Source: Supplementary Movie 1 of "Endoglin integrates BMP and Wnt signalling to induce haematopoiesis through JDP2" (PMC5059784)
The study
The authors use mouse embryonic stem (ES) cells, mouse embryos and zebrafish to ask how the receptor endoglin (Eng) and BMP and Wnt signals affect the choice between blood and heart fates in early mesoderm.

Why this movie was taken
It belongs to a set of three testing the cardiac potential of sorted cells. Day 3 embryoid bodies from Brachyury-GFP reporter ES cells were sorted for GFP, Eng (E) and Flk-1 (F), and the cells were reaggregated for 24 h. The reaggregates were plated as a monolayer for 5 days, on OP9 stromal cells according to the caption (the methods say gelatinized plates). The printed label E+F- means Eng-positive, Flk-1-negative. The caption indicates treatment with the Wnt inhibitor IWR-1, although the frames do not show this; DMSO was the vehicle. The other movies show unsorted and E-F- cells. Single field, apparently transmitted light, with no fluorescent marker described. Time interval, playback speed and scale are not given.

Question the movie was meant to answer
Is there any spontaneous contractile activity in this culture, and if so, where and with what pattern?

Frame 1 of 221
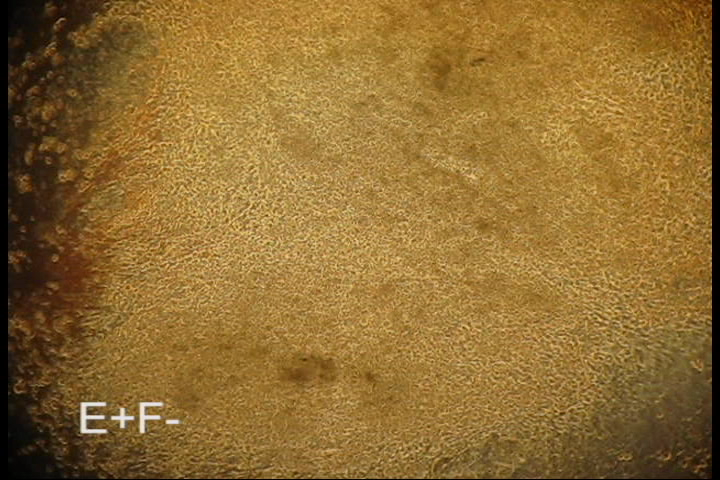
The culture is a crowded sheet of cells descended from early mesoderm, and the question is whether any of them have become working heart muscle. The founders were Eng-positive, Flk-1-negative cells sorted from day 3 embryoid bodies, reaggregated, then plated for five days, perhaps over OP9 stroma. Endoglin is a co-receptor for BMP/TGF-β ligands. In other mouse ES work it speeded blood commitment in Flk-1-positive mesoderm, while Flk-1-negative fractions made no blood colonies with or without it [PMC4571086], so blood is not the expected fate here. Wnt signalling helps induce mesoderm but later restrains cardiac specification; IWR-1, if present here, would lift that restraint by stabilising Axin so that β-catenin is degraded [PMC5564614].

Cardiomyocytes would reveal themselves by beating: immature ones depolarise spontaneously, calcium enters and triggers sarcomere shortening, and gap junctions pass the excitation to neighbours. Coupled cells would therefore twitch together, or in a fixed order, and tug passive cells with them, whereas isolated clusters could keep separate rhythms.

Here the cells form a nearly continuous, tightly packed layer, locally aligned into streams toward the shaded margin. A few denser patches are probably multilayered cells or reaggregate remnants. Rounded, refractile cells at that margin are probably loosely attached or dying. Morphology alone identifies no cardiomyocytes, and a single still cannot show contraction, so this is the resting reference, or an unknown phase of a beat.

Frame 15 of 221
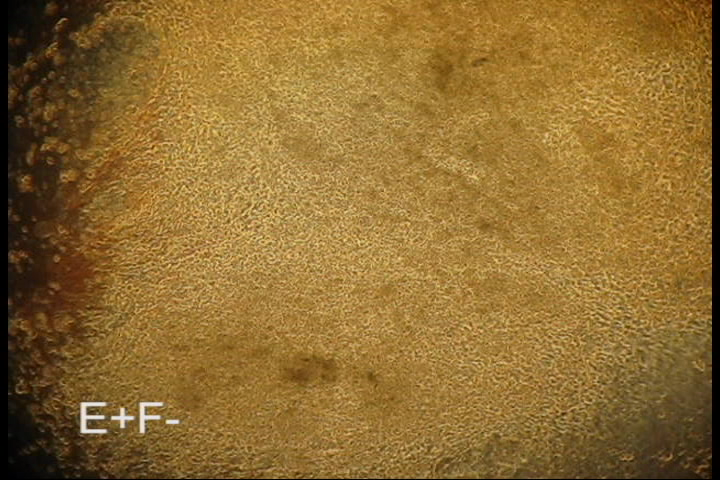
The culture beats within this interval, so some of these mesoderm descendants have become working heart muscle. Two separate parts of the sheet shorten and recover: a broad area between the shaded margin and the upper patch, most contracted around frames 7 to 10, and a band beneath the lower patch and its small dense cluster, around frames 9 to 12. In each, cells on opposite sides are pulled inward toward a common centre and then spring back, which is what sarcomere shortening in a coupled group of cardiomyocytes does. The band also darkens as it shortens, probably because thicker tissue scatters more light.

A third, weaker site on the side of the sheet away from the margin is drawn in at about frame 15, after the first two have let go. That delay could be slow conduction from the first areas or a separate pacemaker; one beat cannot tell.

The rounded marginal cells and adjoining streams do not twitch. From about frame 11 the whole field slides as one, which is movement of the dish or camera and not of the tissue.

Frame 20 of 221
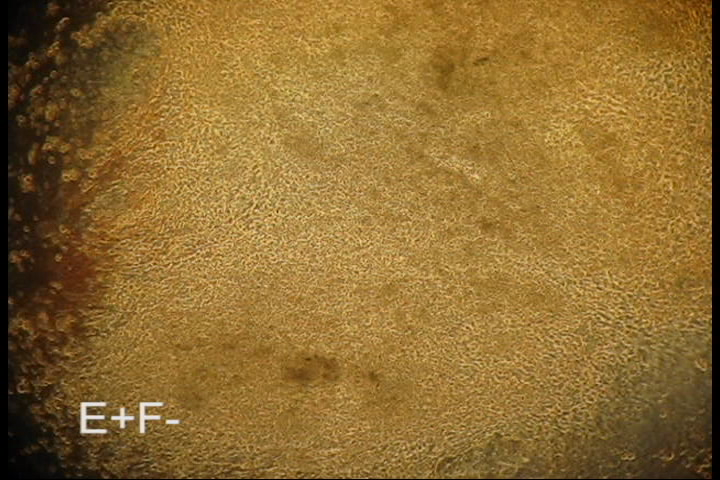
The two main contractile areas, between the margin and the upper patch and beneath the lower patch, are resting between beats. Both have already sprung back, and their cells keep their relaxed positions while calcium is presumably low and the pacemaker cells drift back toward threshold. The weaker site on the side away from the shaded margin relaxes early in this interval, so the contraction that began near the margin side has finished there too.

The rounded marginal cells, the neighbouring streams and the upper patch show no twitch of their own. The last part of the common sideways slide of the field ends by frame 20 and says nothing about the cells. A resting gap of several frames between twitches of only about three frames each is what a spontaneously paced cardiac tissue would show, but the interval to the next beat is still needed before calling this a rhythm.

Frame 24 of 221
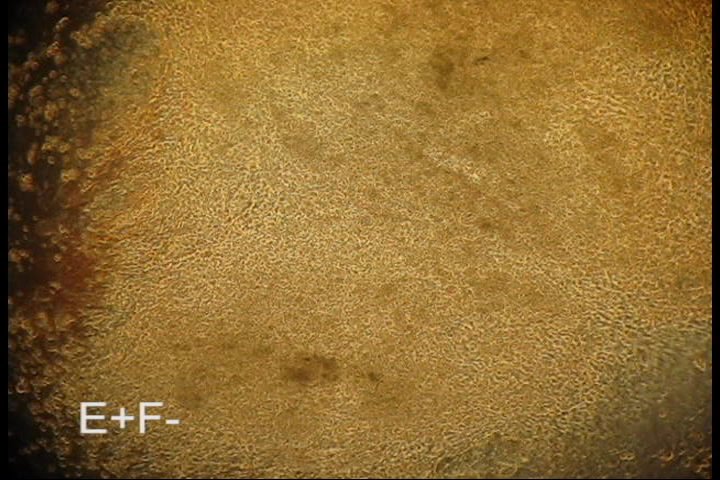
A second beat begins. The end of the lower band farthest from the shaded margin draws in first, at about frame 22, and the area between the margin and the upper patch starts to shorten at almost the same time, beginning at its upper end. By frame 24 that area is shrinking over most of its width and the central part of the lower band has joined in. Two groups of cells starting within a few frames of each other suggest that excitation reaches both from a shared source, though two pacemakers in step would look the same.

The pull comes from ordinary-looking, flat, packed cells. The dense patches and the aligned stream beside the shaded margin are not the source: the stream and its rounded neighbours stay where they are. Working cardiomyocytes here are therefore part of the confluent sheet and cannot be picked out by their appearance at rest.

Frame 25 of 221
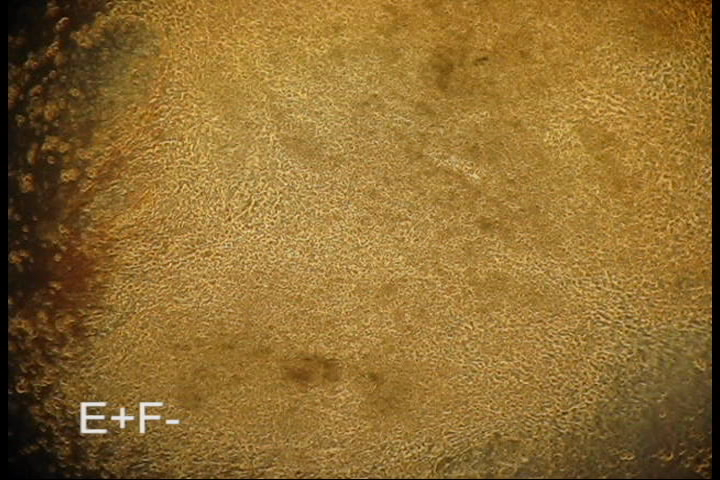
The area between the shaded margin and the upper patch reaches about its strongest pull in this single step. Cells all around it are displaced toward its centre, and the first beat looked the same about 17 frames earlier, so the contraction recurs. Image noise cannot produce this converging movement; sarcomeres shortening together in a coupled sheet can.

The band beneath the lower patch is following, with its shortening still building. The lower patch is starting to be carried toward the small cluster, which makes it a passenger, or a participant, in the contraction next to it. The rounded marginal cells and the aligned stream beside them remain still, so little force reaches that edge.

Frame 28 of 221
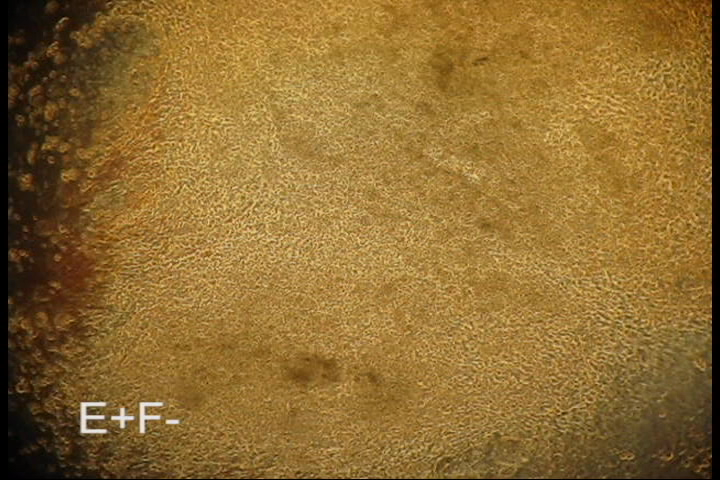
The beat passes its peak. The lower band is fully contracted at about frames 26 to 27, one or two frames after the area between the margin and the upper patch, which is already lengthening again. Beneath the small cluster a broad shadow deepens as the cells thicken, and tissue from both sides moves inward. The lower patch is carried toward the cluster side along with it, so the gap that appears between the patch halves changes with the beat and is not random image detail.

This peak comes about 17 frames after the first one, in the same places and the same order. Repeated shortening with a fixed sequence argues for electrically coupled cardiomyocytes. The rounded marginal cells and adjoining stream do not take part.

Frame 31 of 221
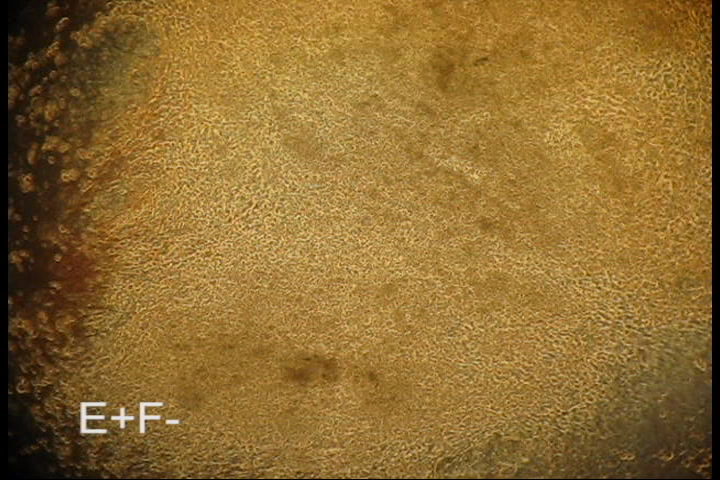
The two main areas relax. The band beneath the lower patch loses its shadow by about frame 29 and its cells move back outward, and the area between the margin and the upper patch has largely returned to its resting position. Such recoil is expected once calcium is pumped out of the cytosol and the stretched neighbours pull the shortened cells back to length.

As they let go, cells on the side of the sheet away from the shaded margin begin to draw together. The contraction is therefore not simultaneous: this far site is activated roughly six or seven frames later than the main areas, as it was in the first beat. The rounded marginal cells stay still. Slow conduction across a sheet of patchy cardiomyocytes would give such a lag, although a mechanical pull alone would not, because it would arrive almost at once.

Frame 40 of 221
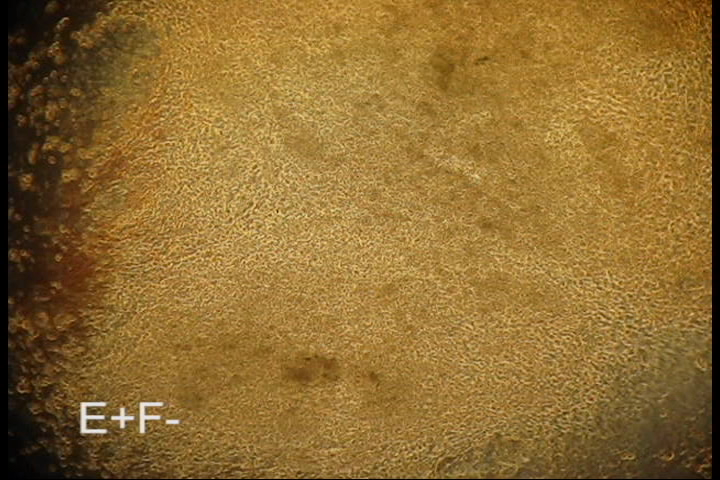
The delayed part of the beat runs its course while the main areas rest. The site on the side away from the shaded margin is most contracted at about frame 32 and then relaxes. Weaker shortening follows closer to the lower band, around frames 35 to 36, and reaches the far end of that band at about frame 39. Contraction thus moves step by step along that side of the sheet, the pattern expected of a slow excitation wave carried by gap junctions.

Meanwhile the area between the margin and the upper patch and the centre of the lower band keep their relaxed shape from about frame 31, a rest longer than their twitch. At the very end the first of these begins to move again. If the wave along the far side feeds the next beat of the lower band, the activity could circulate; a single pacemaker with slow conduction is equally possible.

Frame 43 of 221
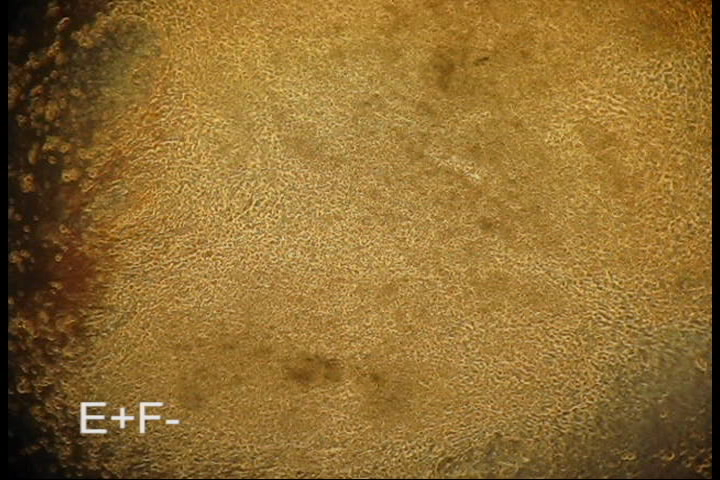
The third beat arrives on time. The area between the shaded margin and the upper patch draws inward from frame 41 and is near full contraction at 43, again about 17 frames after its previous peak. The band beneath the lower patch is shortening behind it. The shadow around the small cluster, and the softer look of the patch, come from cells thickening and moving as they contract.

The order is the same as before, with the far end of the lower band going first, the area by the margin next and the cluster's surroundings about one frame later. A fixed order on each beat points to tissue excited along a constant route. The rounded cells at the margin and the stream beside them are not drawn in.

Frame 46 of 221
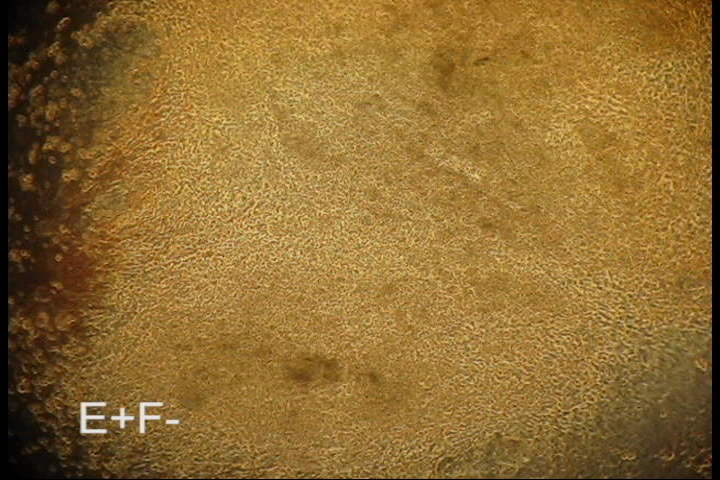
The lower band goes through its peak and starts to relax. It is most contracted at about frames 44 to 45, when the shadow beneath the small cluster is deepest, and by frame 46 the shadow is thinning and the lower patch is moving back. The area between the margin and the upper patch has already released. The softening and sharpening of the patch here follow the contraction cycle: cells thicken and shift, then flatten and return.

From half contraction to half relaxation, each region stays shortened for only about three frames, a brief twitch within a much longer rest, as calcium rises and is cleared again. The rounded marginal cells keep still throughout, and the dense upper patch shows no inward pull.

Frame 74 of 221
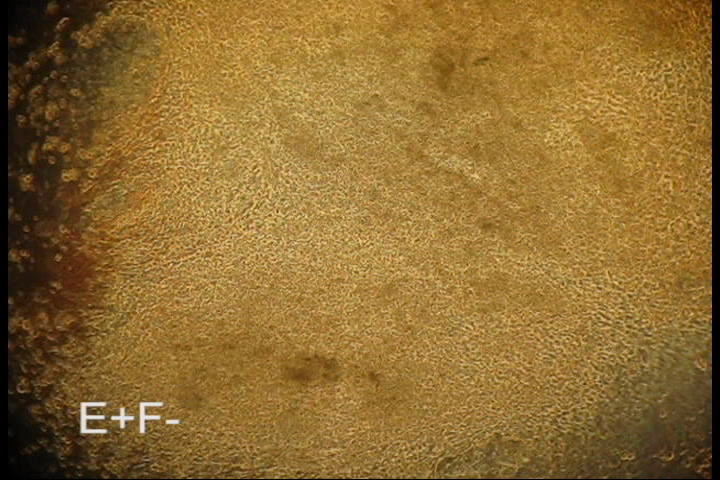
The culture beats steadily through this longer stretch. The lower band finishes relaxing at about frame 47, and the site away from the shaded margin contracts around frame 50. The next beat then follows: the far end of the lower band near frame 57, the area between the margin and the upper patch near 60, the tissue beneath the lower patch and small cluster from about 61 to 64, and the far site again near 67. A further beat is starting at the far end of the lower band at 74.

The spacing stays at 17 to 18 frames with the same sequence, so the regions are locked to one rhythm. Independent pacemakers would be expected to slip against each other, which makes electrical coupling the likely explanation. The bright streak in the middle of the sheet, the upper patch and the rounded marginal cells do not shorten, so they are non-contractile or too stiffly held to move.

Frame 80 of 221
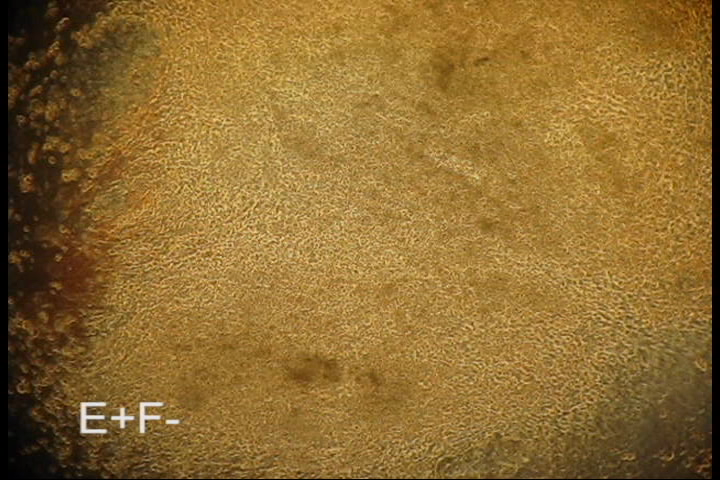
Another beat unfolds in the usual order. The area between the shaded margin and the upper patch pulls inward to a peak near frames 77 to 78, and the band around the small dense cluster follows, most contracted near frame 79. The shadow around the cluster deepens, tissue on both sides moves toward it, and the lower patch is carried the same way. The cluster is thus a visible marker inside a much wider contracting band, more likely embedded in the muscle than the only source of force.

By frame 80 the area by the margin is already lengthening while the lower band is still shortened, which confirms that the two are activated one after the other. The rounded marginal cells and adjoining stream remain still.

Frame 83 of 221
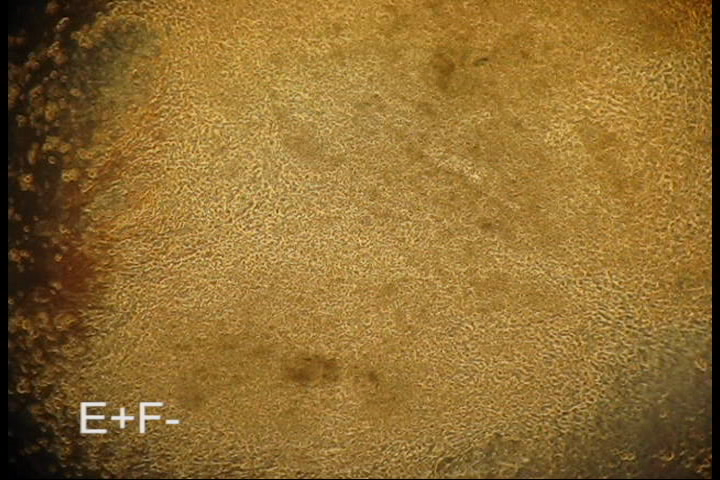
The lower band relaxes. The shadow around the small cluster thins by about frame 81, and the tissue on either side moves back out, so this is the recoil that completes the twitch. The lower patch returns with it. The area between the margin and the upper patch had already released a frame or so earlier and stays at its resting length.

At the same time the cells on the side away from the shaded margin begin to shorten, as they have after each beat of the main areas. One region relaxing while another contracts fits excitation arriving at different times in different parts of the sheet. The rounded marginal cells and the stream beside them stay in place.

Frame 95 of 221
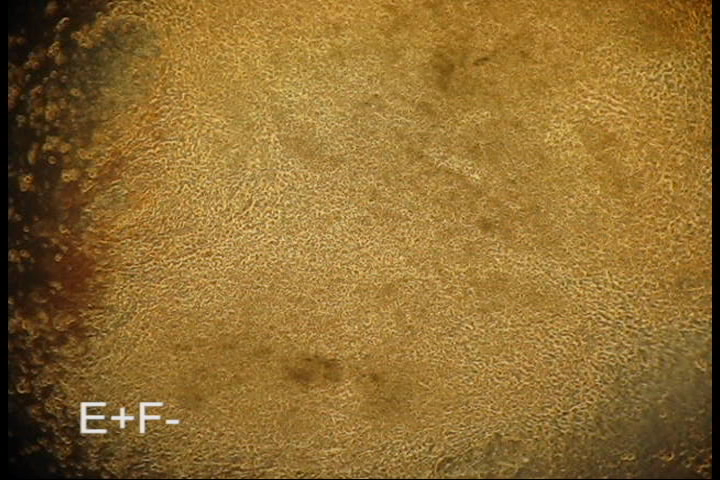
The culture completes one beat and starts another. The site away from the shaded margin contracts near frame 85 and relaxes, and the main areas then rest. The far end of the lower band shortens near frame 91, the area between the margin and the upper patch pulls in from about 93 to a peak near 95, and the tissue around the small cluster is just beginning. There a broad shadow spreads, the cluster's core blurs, and the lower patch edges toward it, as shortening cells thicken and drag their neighbours.

The spacing to the previous beat is again 17 to 18 frames, and the order is unchanged. Regular timing with fixed delays between regions is best explained by coupled cardiomyocytes following one pacemaker or one recurring wave. The dark streak by the upper patch and the rounded marginal cells do not move with the rhythm.

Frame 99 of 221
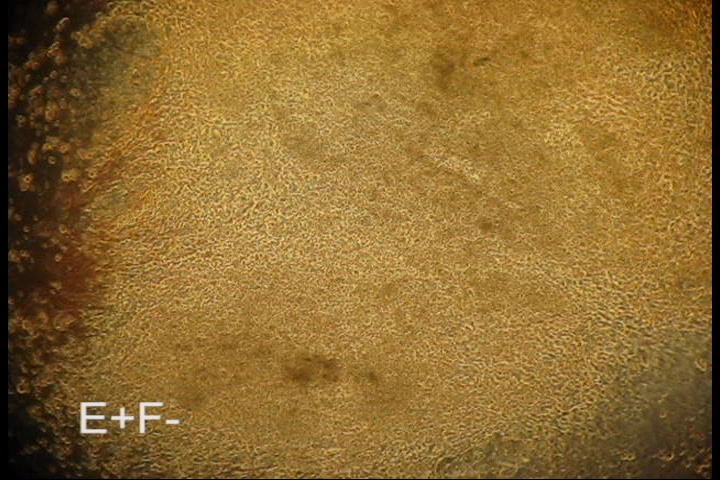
The tissue around the small cluster completes a contraction and release. Its shadow is deepest at frames 96 to 98, with the cluster's core blurred and the lower patch drawn toward it, and by frame 99 the shadow has thinned and the core is sharpening. The area between the margin and the upper patch was ahead of it, at its peak near 95 and released by about 98. Fast shortening followed by a similarly quick return fits calcium entering, activating the sarcomeres and being cleared within a few frames.

Both regions lose a few percent of their area at the peak, roughly 4% in the area by the margin and 3% around the cluster. That is a coordinated twitch of many cells, although each cell moves very little. The rounded marginal cells barely move, and the upper streak does not follow, so the force stays within the contracting areas and their near surroundings.

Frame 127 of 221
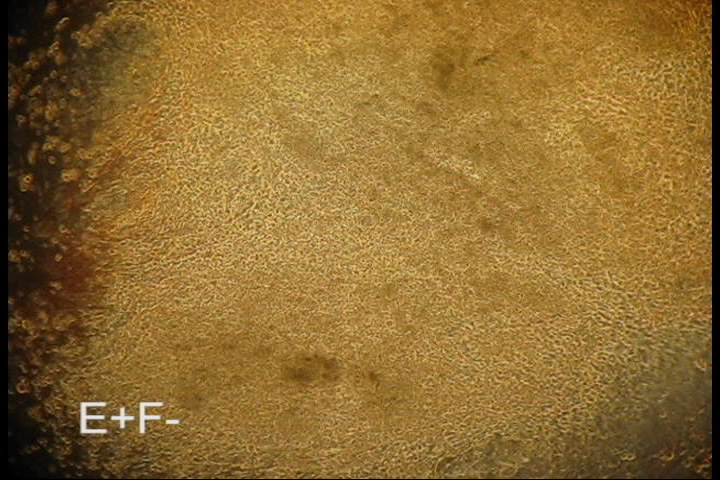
The culture goes through another complete cycle. The site away from the shaded margin contracts near frame 102, the far end of the lower band near 109, the area between the margin and the upper patch near 112, and the tissue around the small cluster from about 113 to 116. The far site follows near 120, and the far end of the band starts again near 126. At frame 127 the area by the margin and the cluster are still at rest, about to beat.

The interval is again about 17 frames. If the file plays close to real time at 25 to 30 frames per second, that is roughly 85 to 105 beats per minute, faster than the 40 to 60 measured for mouse ES-derived cardiomyocytes at days 8 to 12 in other work [PMC10814988]; the true frame interval is not known.

The rounded marginal cells and the stream beside them take no part, but the activity reaches well beyond the cluster, across about a third of the field.

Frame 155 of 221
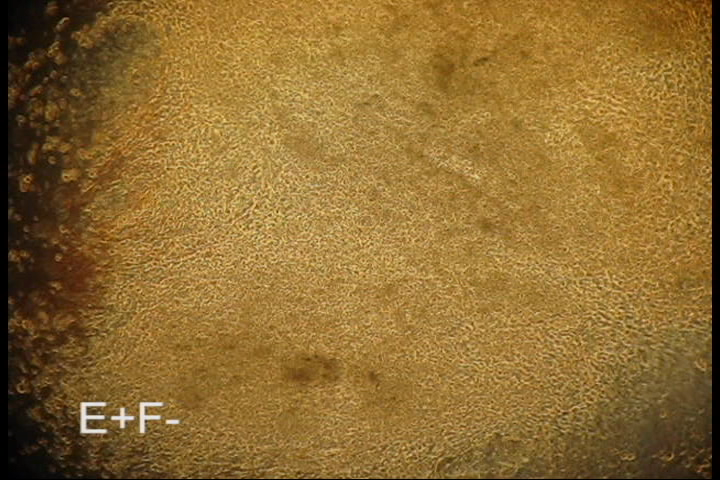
The culture beats twice more with the same strength and order. The area between the shaded margin and the upper patch peaks near frames 130 and 147, and the tissue around the small cluster follows, most contracted near 131 and 149 and released by about 133 and 151. The site away from the margin contracts near 137 and 154, after the others have relaxed. Rest occupies most of each region's cycle, as spontaneous depolarisation brings the pacemaker cells back to threshold.

Within the lower band the shortening itself travels, starting at the end away from the margin and reaching the margin side several frames later. In the area by the margin it runs from the upper end downward. Such directed spread inside one region shows activation passing from cell to cell. The lower patch is carried toward the cluster with each beat.

The rounded marginal cells show no beat and only creep very slowly, as loosely attached cells might.

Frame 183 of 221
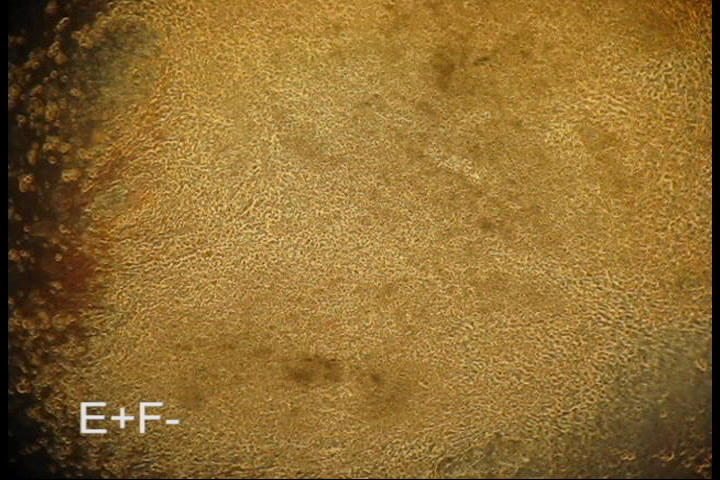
The culture keeps its rhythm without a pause. A full beat occurs near frame 165, when the area between the margin and the upper patch draws in, followed by the tissue around the small cluster from about 165 to 168. The site away from the shaded margin contracts near 172, and the far end of the lower band near 161 and again near 178. At frame 183 the next beat is under way: the area by the margin has just peaked, and around the cluster the shadow has spread and the core has blurred as the cells thicken.

The intervals remain 17 to 18 frames, so no beat is skipped. A pacing this steady suggests one dominant pacemaker or a stable circulating wave rather than several competing sites. The lower patch moves toward the cluster, while the rounded marginal cells, the adjoining stream and the streak by the upper patch do not beat.

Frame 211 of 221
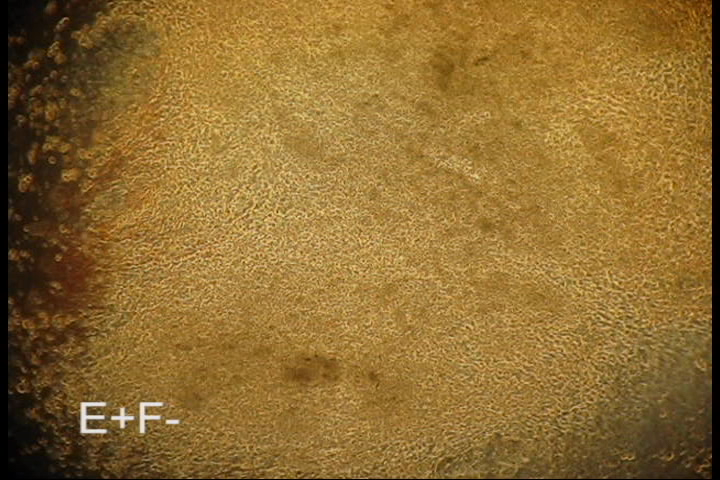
The beat under way at frame 183 is released, and one more follows with the same strength. Around the small cluster the shadow thins by about frame 186 as the cells lengthen, the site away from the shaded margin contracts near 189, and the far end of the lower band near 196. The area between the margin and the upper patch then peaks near 200, and the cluster's surroundings near 201, released by about 203. The far site contracts again near 207, so at frame 211 all of these areas are relaxed.

Peak shortening around the cluster differs hardly at all between the two beats, so there is no sign of fatigue or failing excitation. The lower patch follows the contraction, and the rounded marginal cells and aligned stream do not. Cardiomyocytes thus seem to occupy several areas of the sheet, with quiet cells between them, and the fixed delays suggest that excitation still crosses those gaps.

